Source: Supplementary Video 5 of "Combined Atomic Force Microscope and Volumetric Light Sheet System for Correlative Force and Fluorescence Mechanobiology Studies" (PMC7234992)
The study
The authors build a microscope joining side-view light sheet volume imaging to an atomic force microscope (AFM), and use it to study cytoskeleton and forces in living cells, including macrophages during Fcγ receptor-mediated phagocytosis.

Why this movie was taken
To image F-actin through the whole cell while recording force. A live RAW 264.7 mouse macrophage expresses HaloTag F-tractin (F-actin marker, JaneliaFluor 549). A 6 µm IgG-coated bead, fixed to an AFM cantilever, is lowered to about 0.5 µm above the cell and its base held there for 1800 s; the bead cannot be fully engulfed. Top: 3D side view; red to yellow is probably increasing F-tractin signal, and the bead seems not to be displayed. Parts of a second cell are in view. Bottom: force on the bead (nN; negative is downward, toward the cell) against time (s), with a red line marking the current time. About 9.85 s per volume; box 28.1 × 21.7 × 19.0 µm.

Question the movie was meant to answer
How is F-actin arranged in 3D over time as a macrophage meets an IgG-coated bead, and what force acts on the bead meanwhile?

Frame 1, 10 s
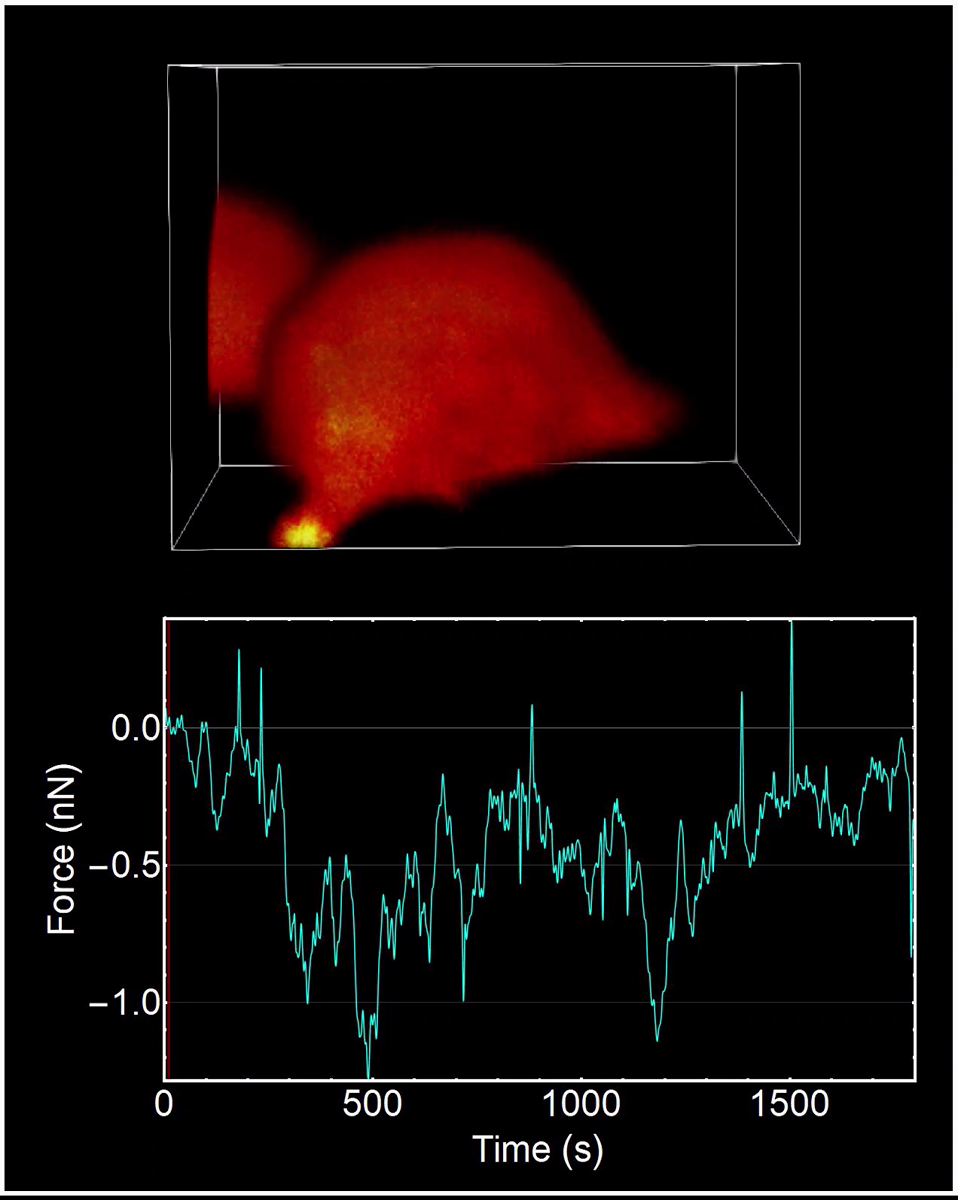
This RAW 264.7 macrophage is built to catch and swallow antibody-coated targets. Its Fcγ receptors bind IgG on a particle and cluster; in macrophages generally, Src-family and Syk kinase signalling then drives Arp2/3-dependent actin branching, which pushes the membrane around the target as a phagocytic cup, while actin remodelling and myosin contraction help draw it inward. Here the bead is tethered to a cantilever whose base is held still about 0.5 µm above the cell. The macrophage must therefore reach up to it, and because it cannot carry the bead away, its pull bends the lever and is read as negative force.

At 10 s the cell appears not yet engaged: force sits near zero, and no cup or large protrusion rises from the rounded upper surface. This volume looks blurred, with soft outlines and no cortical texture, so its smooth, even F-tractin signal cannot be read as a smooth cortex, and small ruffles could be hidden. The densest signal lies in a narrow foot at the base, probably an adhesive, podosome-rich or ruffling attachment, with a moderately enriched region above it. The foot meets the floor of the imaged box, so part of the base may lie outside it. The opposite side tapers into a blunt extension, so the cell is already polarised. The neighbouring macrophage shows no comparable hotspot in its visible portion.

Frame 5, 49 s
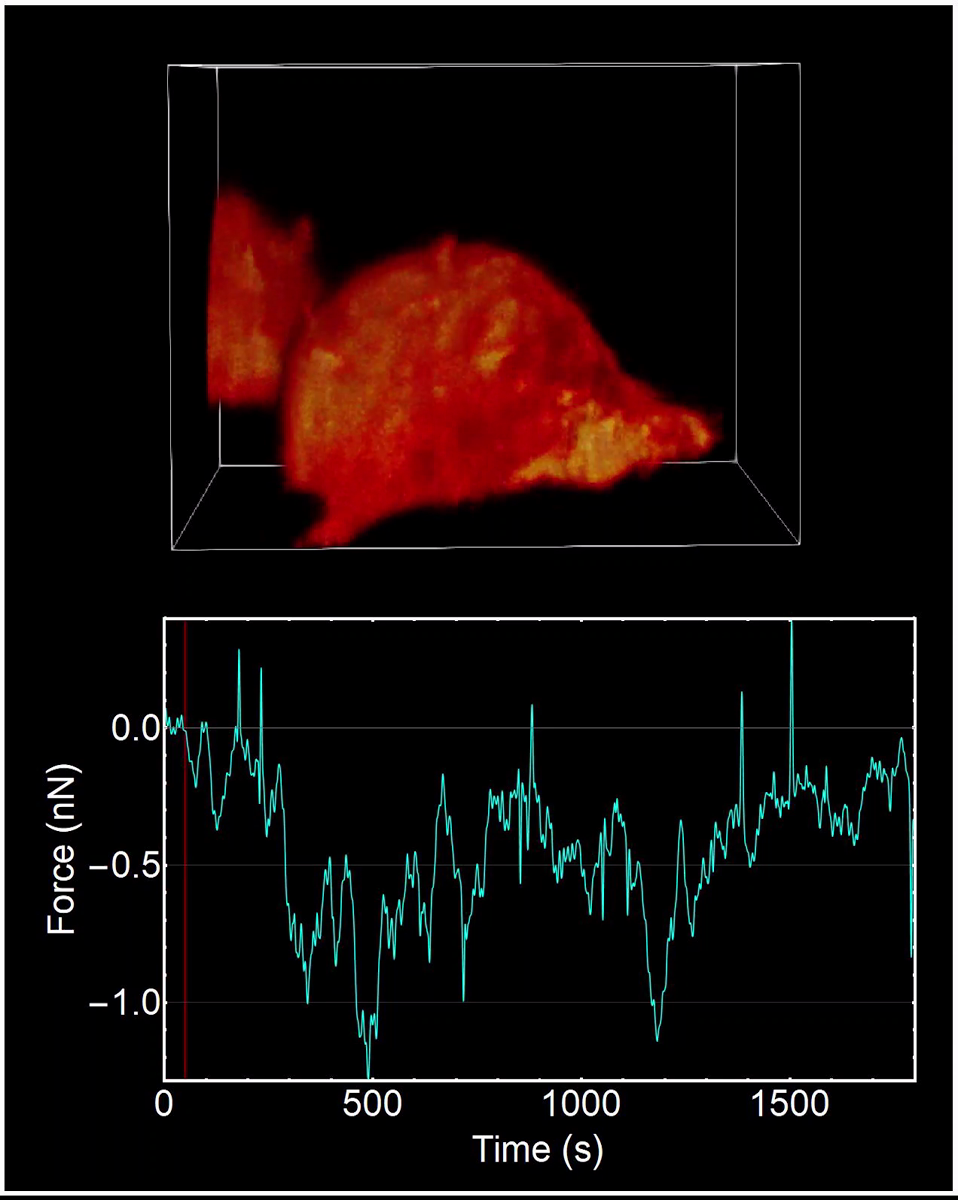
The macrophage is building F-actin in its tapered basal extension, while force on the bead remains near zero. F-tractin first marks small patches near the tip, then from 30 to 49 s spreads back along the lower edge into a broad, dense zone. That progressive growth suggests local actin assembly, probably Arp2/3-driven ruffling or new adhesion, though filaments sliding in or membrane folding could add to it. The opposite foot keeps losing signal after 20 s, so the two attachments are changing in opposite directions; whether they compete for a shared actin pool is a guess. The foot's much larger drop between 10 and 20 s is uncertain, because the 10 s volume was blurred.

The dome carries shifting ridges and patches, with a small projection at its top by 49 s, but no cup. Without a pull, this looks like ordinary exploratory remodelling rather than established phagocytosis.

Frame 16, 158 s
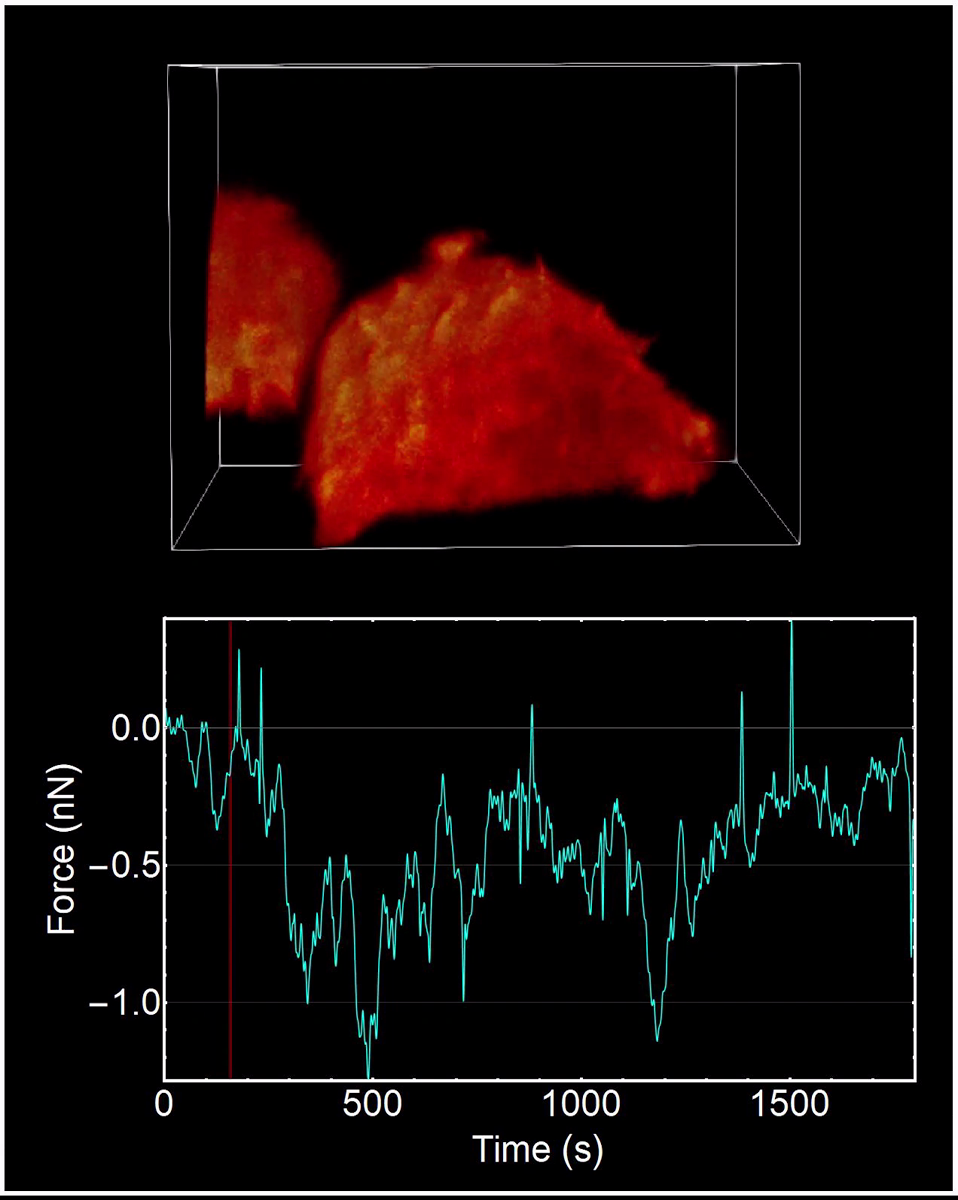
The macrophage now appears to be making its first weak, intermittent pulls on the bead. Force dips to about −0.2 nN near 75 s, returns to zero, falls to about −0.35 nN near 130 s, then relaxes toward −0.1 nN by 158 s. These swings exceed the initial baseline noise, suggesting a few receptor-IgG bonds being loaded and released, though cantilever drift could contribute.

The small apical projection persists throughout, staying F-tractin-rich, and by 158 s stands out as a flat-topped knob about 2 µm wide. It is probably the contact site, perhaps a nascent cup, but the hidden bead leaves this unproven. Its rise as tension eases would fit actin polymerisation pushing upward between pulls.

The basal extension's dense F-actin shrinks to its tip by 69 s and has largely faded by 158 s, favouring a transient ruffle over lasting adhesion. Meanwhile the flank above fills out, straightening the profile. The opposite foot brightens again from 79 to 118 s, so its earlier decline was fluctuation, weakening my shared-pool guess.

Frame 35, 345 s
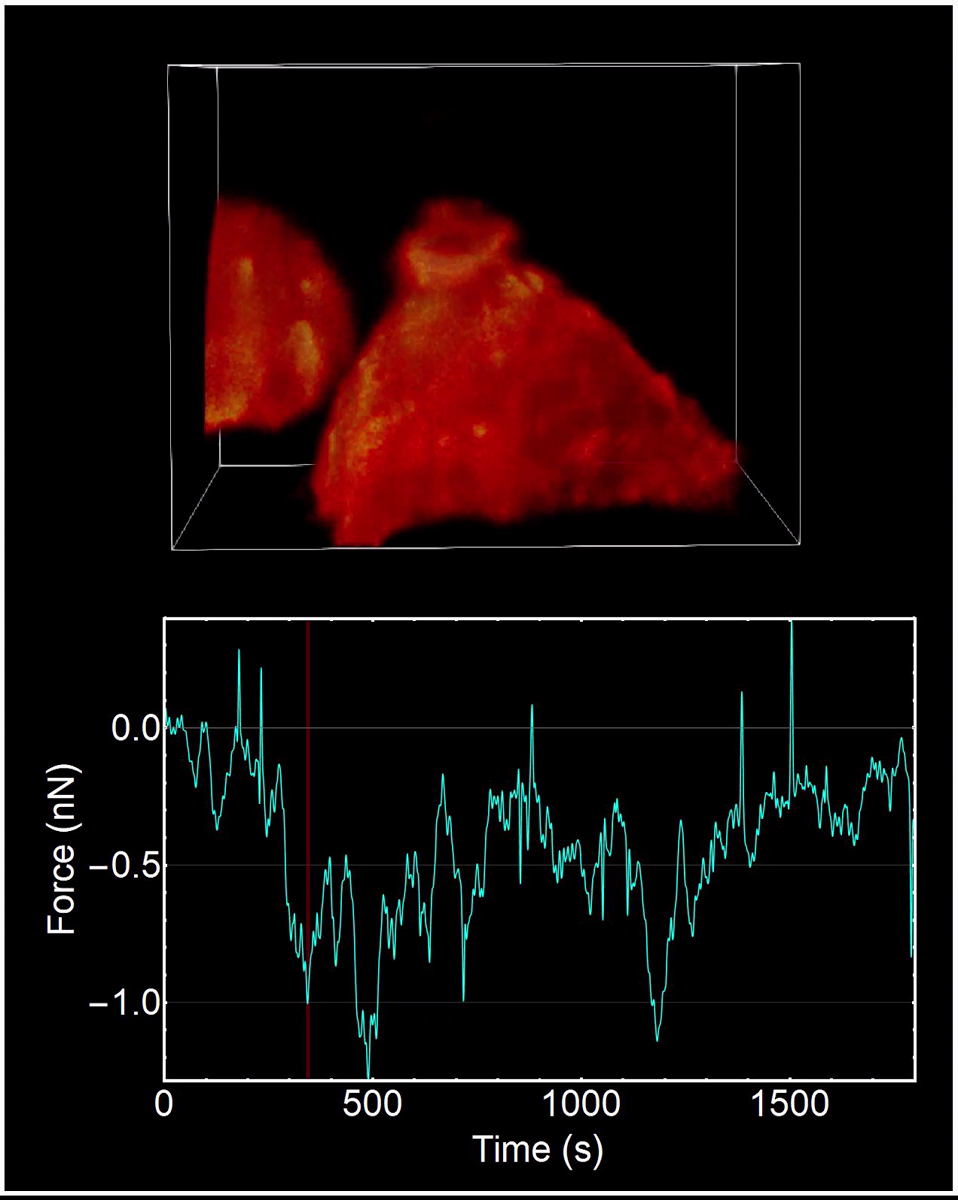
The macrophage has built a phagocytic cup and begun pulling hard on the bead. Its apical knob spreads from about 2 µm wide at 158 s to a 5–5.5 µm F-tractin-rich collar by 197 s, close to the width of the bead, and already encloses a shallow hollow. From about 236 s the far rim rises, deepening the cup. This strongly supports the knob as a nascent cup at the contact site, where Fcγ receptor signalling is probably driving Arp2/3 branching that spreads the membrane over the unseen bead.

Force lags this assembly by about 90 s: it stays above −0.4 nN until about 280 s, then plunges to roughly −0.7 nN by 300 s and −1.0 nN by 345 s. The rim persists as the pull grows, so the cup can hold its form while the cell draws the bead inward. Myosin contraction or actin flow, coupled through bound receptors, could supply that pull.

Below the cup, the rounded shoulder becomes conical by about 227 s, before the strong pull, so spreading onto the bead probably begins reshaping the body before tension builds. Flank F-actin patches come and go, as in the neighbour, suggesting ordinary ruffling. Brief upward force spikes occur near 180 s, while the collar is spreading, and 230 s; they could be pushes or cantilever disturbances.

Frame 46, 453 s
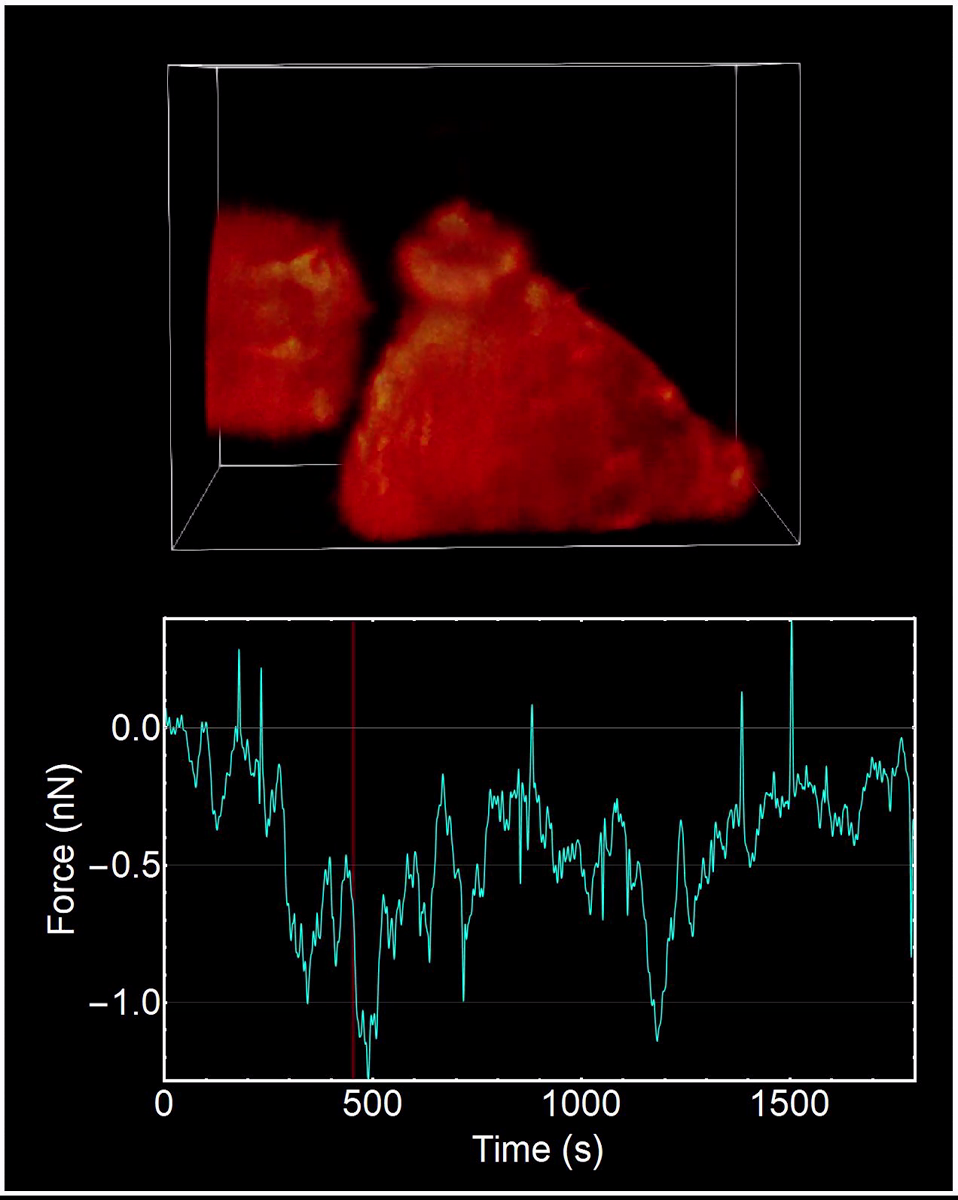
The macrophage holds its phagocytic cup in place while its pull rises and falls, so cup structure and tension are only loosely coupled. Force eases from −1.0 to about −0.5 nN by 398 s, returns to nearly −0.9 nN near 413 s, eases again by 437 s, and is dropping steeply at 453 s. Throughout, the F-tractin-rich rim remains, becoming fuller and rounder at roughly bead width above a narrower neck. Bursts of contraction or actin flow, with slipping and re-engaging receptor-IgG bonds, could produce such cycles on a bead that cannot be swallowed.

The foot throws out a brief F-actin-rich ruffle at 384 s, gone by 404 s, then rounds up and draws inward by 453 s as the opposite tip brightens and extends slightly. The cup barely shifts, suggesting basal attachments are being remodelled beneath it.

The neighbour forms ring-like F-actin structures at 384 and 433 s, probably circular ruffles or macropinocytic cups, so a ring alone does not prove bead contact; the persistence and matching size here do the convincing.

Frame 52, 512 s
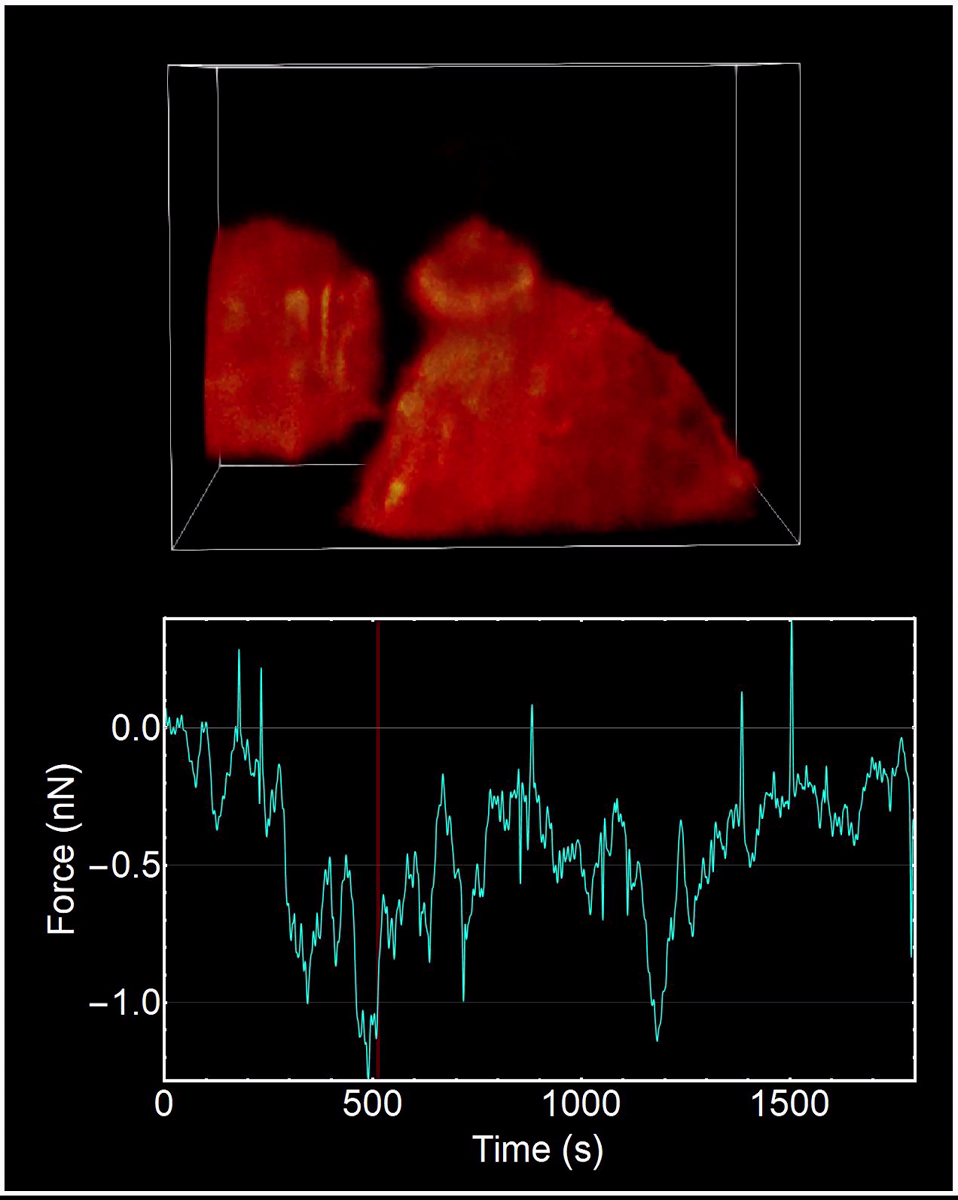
The macrophage makes its strongest pull so far, then starts to let go. Force plunges past −1.1 nN by about 470 s, reaches about −1.3 nN near 490 s (the plot's lower limit), and is recovering steeply by 512 s. The cup stays ring-shaped as it sinks by about 1 µm, but the neighbour, which touches no bead, sinks by about as much. Most of this descent is therefore probably shared drift of the sample or image, and it cannot be taken as the cell drawing the bead down.

Beneath the cup, F-tractin becomes more extensive at the neck, with streaks continuing down the flank to the foot. The foot sharpens from rounded to pointed, with a bright focus by 512 s. Probably an actomyosin-rich cortex links cup to basal adhesion and carries the load, but myosin and adhesions are unlabelled. The opposite flank bulges as its tip flattens, perhaps from displaced cytoplasm.

The intact cup at 512 s favours relaxation or partial bond slippage over detachment. The neighbour's shifting actin ridges again look like independent ruffling.

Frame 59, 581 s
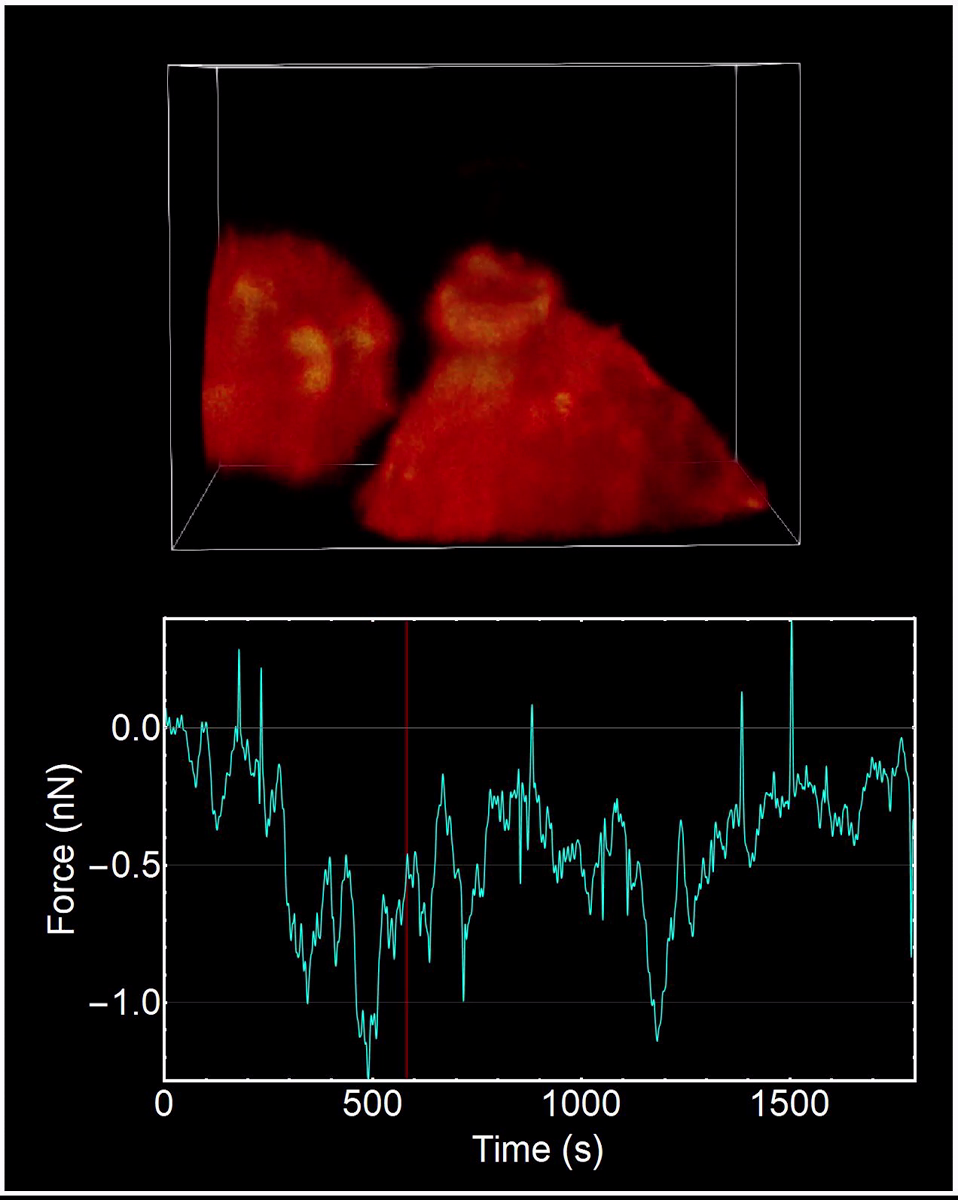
The macrophage is relaxing its strongest pull without giving up its grip. Force rebounds to about −0.6 nN within roughly 15 s of 512 s, dips to about −0.85 nN near 550 s, then eases to about −0.45 nN by 581 s. The intact cup and residual pull rule out complete detachment; a fast release followed by re-pulling fits partial bond rupture or slippage better than slow disassembly.

The cup's lower wall thickens with F-tractin as the pull eases, so actin can accumulate around the stalled bead while tension falls. The cup keeps descending, by about 1.3 µm, even though easing force means the lever is springing up. The neighbour descends too, by over half as much, and both shift sideways, so shared drift probably explains most of this movement, with perhaps a little slippage of the rim down the bead.

Flank F-actin streaks outlast the force drop, persisting to 542 s before largely fading as the foot rounds and retracts, while the neck stays enriched. Streaks may help carry load, but clearly do not set force moment to moment. The neighbour's ridges become a curved ruffle.

